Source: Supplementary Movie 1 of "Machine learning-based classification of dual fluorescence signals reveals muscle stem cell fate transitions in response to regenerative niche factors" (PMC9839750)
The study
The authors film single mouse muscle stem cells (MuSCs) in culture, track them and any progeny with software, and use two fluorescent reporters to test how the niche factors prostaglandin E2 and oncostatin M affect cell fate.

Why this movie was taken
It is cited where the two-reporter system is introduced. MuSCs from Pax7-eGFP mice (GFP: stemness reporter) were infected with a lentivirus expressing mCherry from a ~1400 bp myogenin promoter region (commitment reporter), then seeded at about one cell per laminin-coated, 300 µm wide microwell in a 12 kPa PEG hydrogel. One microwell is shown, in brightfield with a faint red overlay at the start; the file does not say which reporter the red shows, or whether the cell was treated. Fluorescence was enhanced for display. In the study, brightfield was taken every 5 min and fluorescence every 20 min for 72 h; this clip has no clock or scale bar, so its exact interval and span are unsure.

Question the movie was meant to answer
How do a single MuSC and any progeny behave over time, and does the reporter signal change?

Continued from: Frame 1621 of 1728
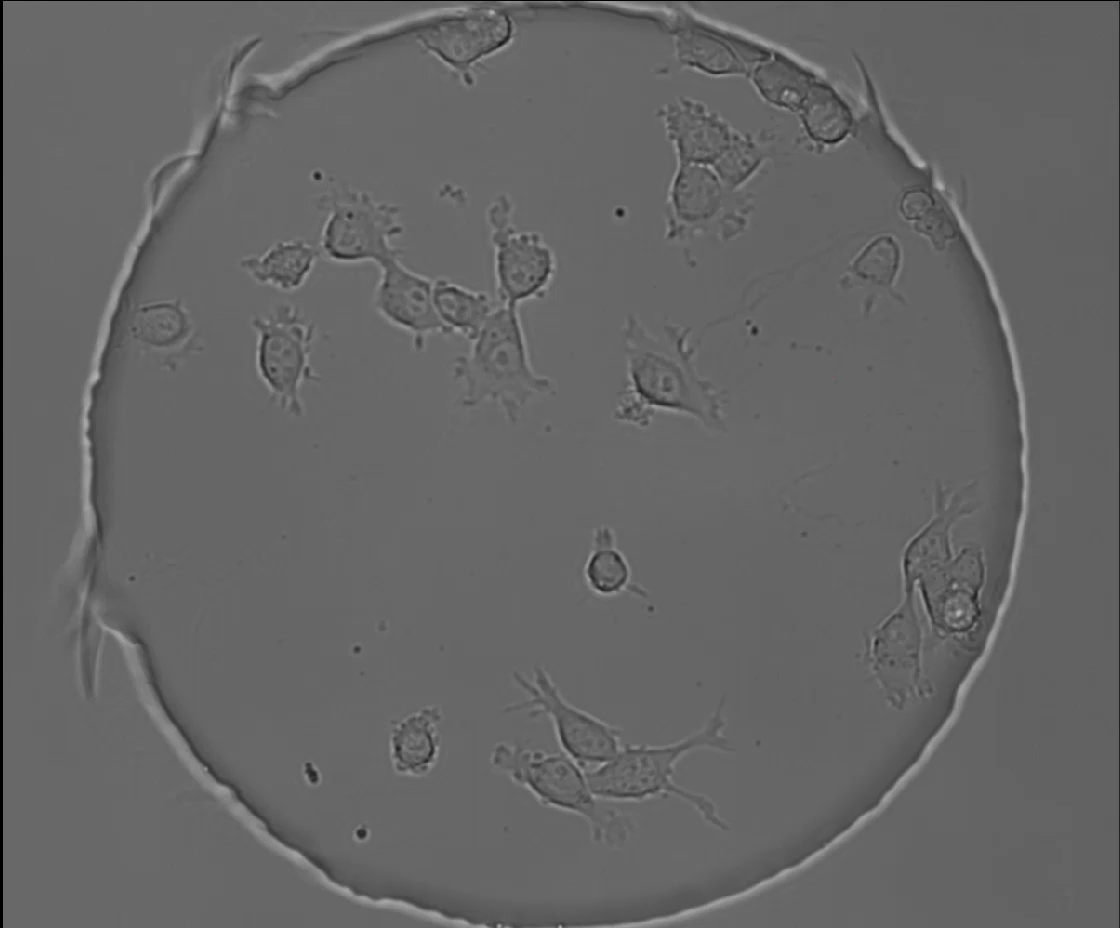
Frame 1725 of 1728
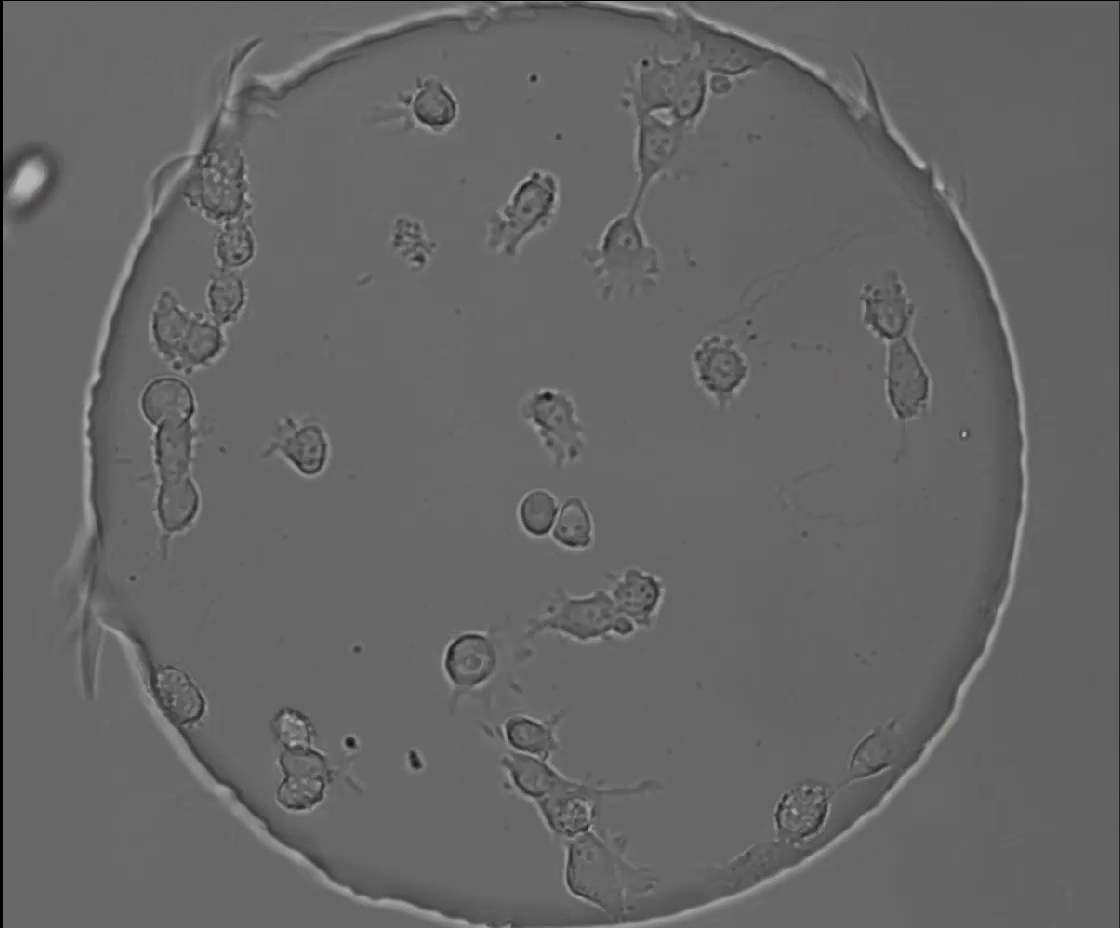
The clone is still proliferating near the end of the movie, rising from roughly 27 cells to about 35, with overlaps limiting the count. On the 72 h timing this took about 4.3 h. Tight, smooth pairs at the lower right by frame 1656 and mid-well now are probably newborn sisters, and a sphere at the lower left became two brilliant, signal-bearing bodies by 1696, as earlier newborn pairs did. Smooth spheres at the left wall and near the bottom may be rounding for mitosis, though the latter's inner disc could be an intact nucleus. The lone rounded cell was probably re-spread as a spindle by 1638, favouring loosened adhesion over division.

One cell has left the clone. At the upper-left wall a spread, signal-bearing cell had become granular and refractile by 1678, lifted out of the focal plane by 1684 and floated over the rim by 1699, still faintly signalling. Lost adhesion is clear; whether it was dying or merely detached is not.

Neighbours built a branching network at upper left by 1690, then dispersed, so contact still does not lead to visible fusion. Foamy fragments leave minor death or shedding possible.

At 1656 and 1673 nearly all cells carried signal, brighter when compact and fainter when flattened, as thickness would predict. This weakens my case for distinctly brighter upper-wall cells. Sustained division argues against general commitment, but individual fates remain unresolved.

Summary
On laminin in a soft microwell, one activated muscle stem cell behaved as a proliferating, migratory myoblast founder. Times assume that signal, seen every eighth frame, marks the study's 20 min fluorescence interval, which makes the clip 72 h. The founder rounded and cleaved at about 2.4 h (frame 58). Its daughters divided within minutes of each other at about 19.5 h, making four cells. Eight were present by 38 h, ten by 45 h, seventeen by 54 h, about 25 by 63 h and about 35 at the end.

Between divisions, the cells probably crawled by integrin adhesion, actin protrusion and myosin-driven tail retraction, cycling between compact, spiky and spindle shapes. For mitosis they rounded into smooth spheres, cleaved and re-spread; one completed this within about 40 min (frames 1537–1553). Some newborn pairs stayed foamy or brilliantly refractile on their neighbours before re-spreading. One cell very probably died: it shrank, blebbed and lost outline and signal together by frame 979, leaving a pale remnant carried by neighbours. Another detached and floated out of the well (frames 1678–1699). Neighbours formed pairs, chains and a brief network, then dispersed. No fusion was evident.

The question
The movie answers the question partly. It clearly shows a single MuSC founding an expanding, motile clone through about five rounds of division (frames 1, 58, 469, 649, 919, 1297, 1513, 1725). Sustained cycling without evident fusion argues against general commitment.

The reporter signal does change, but it does not divide the clone. Signal per cell rose more than twofold between the first and second divisions, fell at each early division and was rebuilt, then held roughly steady from about frame 865 to 1513 while cell number more than tripled, with a modest rise near the end. Steady levels despite dilution mean the cells kept making the reporter. Nearly all cells carried signal whenever sampled, with no lasting split between lineages, and brightness often followed rounding and thickness. A companion movie displays two separable signals; in this one the second appears in cells only as a trace on one refractile body (frame 1609). The visible signal may be the myogenin-promoter reporter, but the file does not say so. I cannot separate stemness, leaky promoter activity or autofluorescence. Treatment is unstated, so the movie says nothing about prostaglandin E2 or oncostatin M.

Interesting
First, cycle length seems to run in families. The founder's daughters both took about 17 h. One of them had two daughters that each cycled in about 12 h, while the other's took about 16 and 19 h; several later cycles were probably 9–12 h. In fibre culture, later cycles are also shorter on average, 10 h then 8 h (PMC3157006). Size or growth state inherited at birth could set the pace. Confidence is moderate, because this is one clone and one track relies on elimination. A FUCCI cell-cycle reporter with lineage tracking across many wells would test this.

Second, foamy, refractile cells have different fates. Newborn pairs at frames 1348 and 1474 kept their signal and apparently recovered, whereas the cell that lysed by 979 lost its signal abruptly. Retained reporter may therefore distinguish reversible blebbing from membrane rupture. A left-wall cell that stayed spherical for at least 30 min and re-spread undivided (frames 1246–1276) may have slipped out of mitosis. Confidence is high for the lysis and moderate for recovery. Imaging F-actin, membrane and DNA with annexin V and a caspase reporter, with and without a ROCK inhibitor, would separate these outcomes.

Third, repeated contacts, including the network at frame 1690, dissolve without visible fusion. Cells still cycling may lack fusion competence. Confidence is high that contacts are transient and low on the cause. Myomaker and myogenin staining, mixing of two-colour membrane-labelled cells, and a switch to differentiation medium would test it.

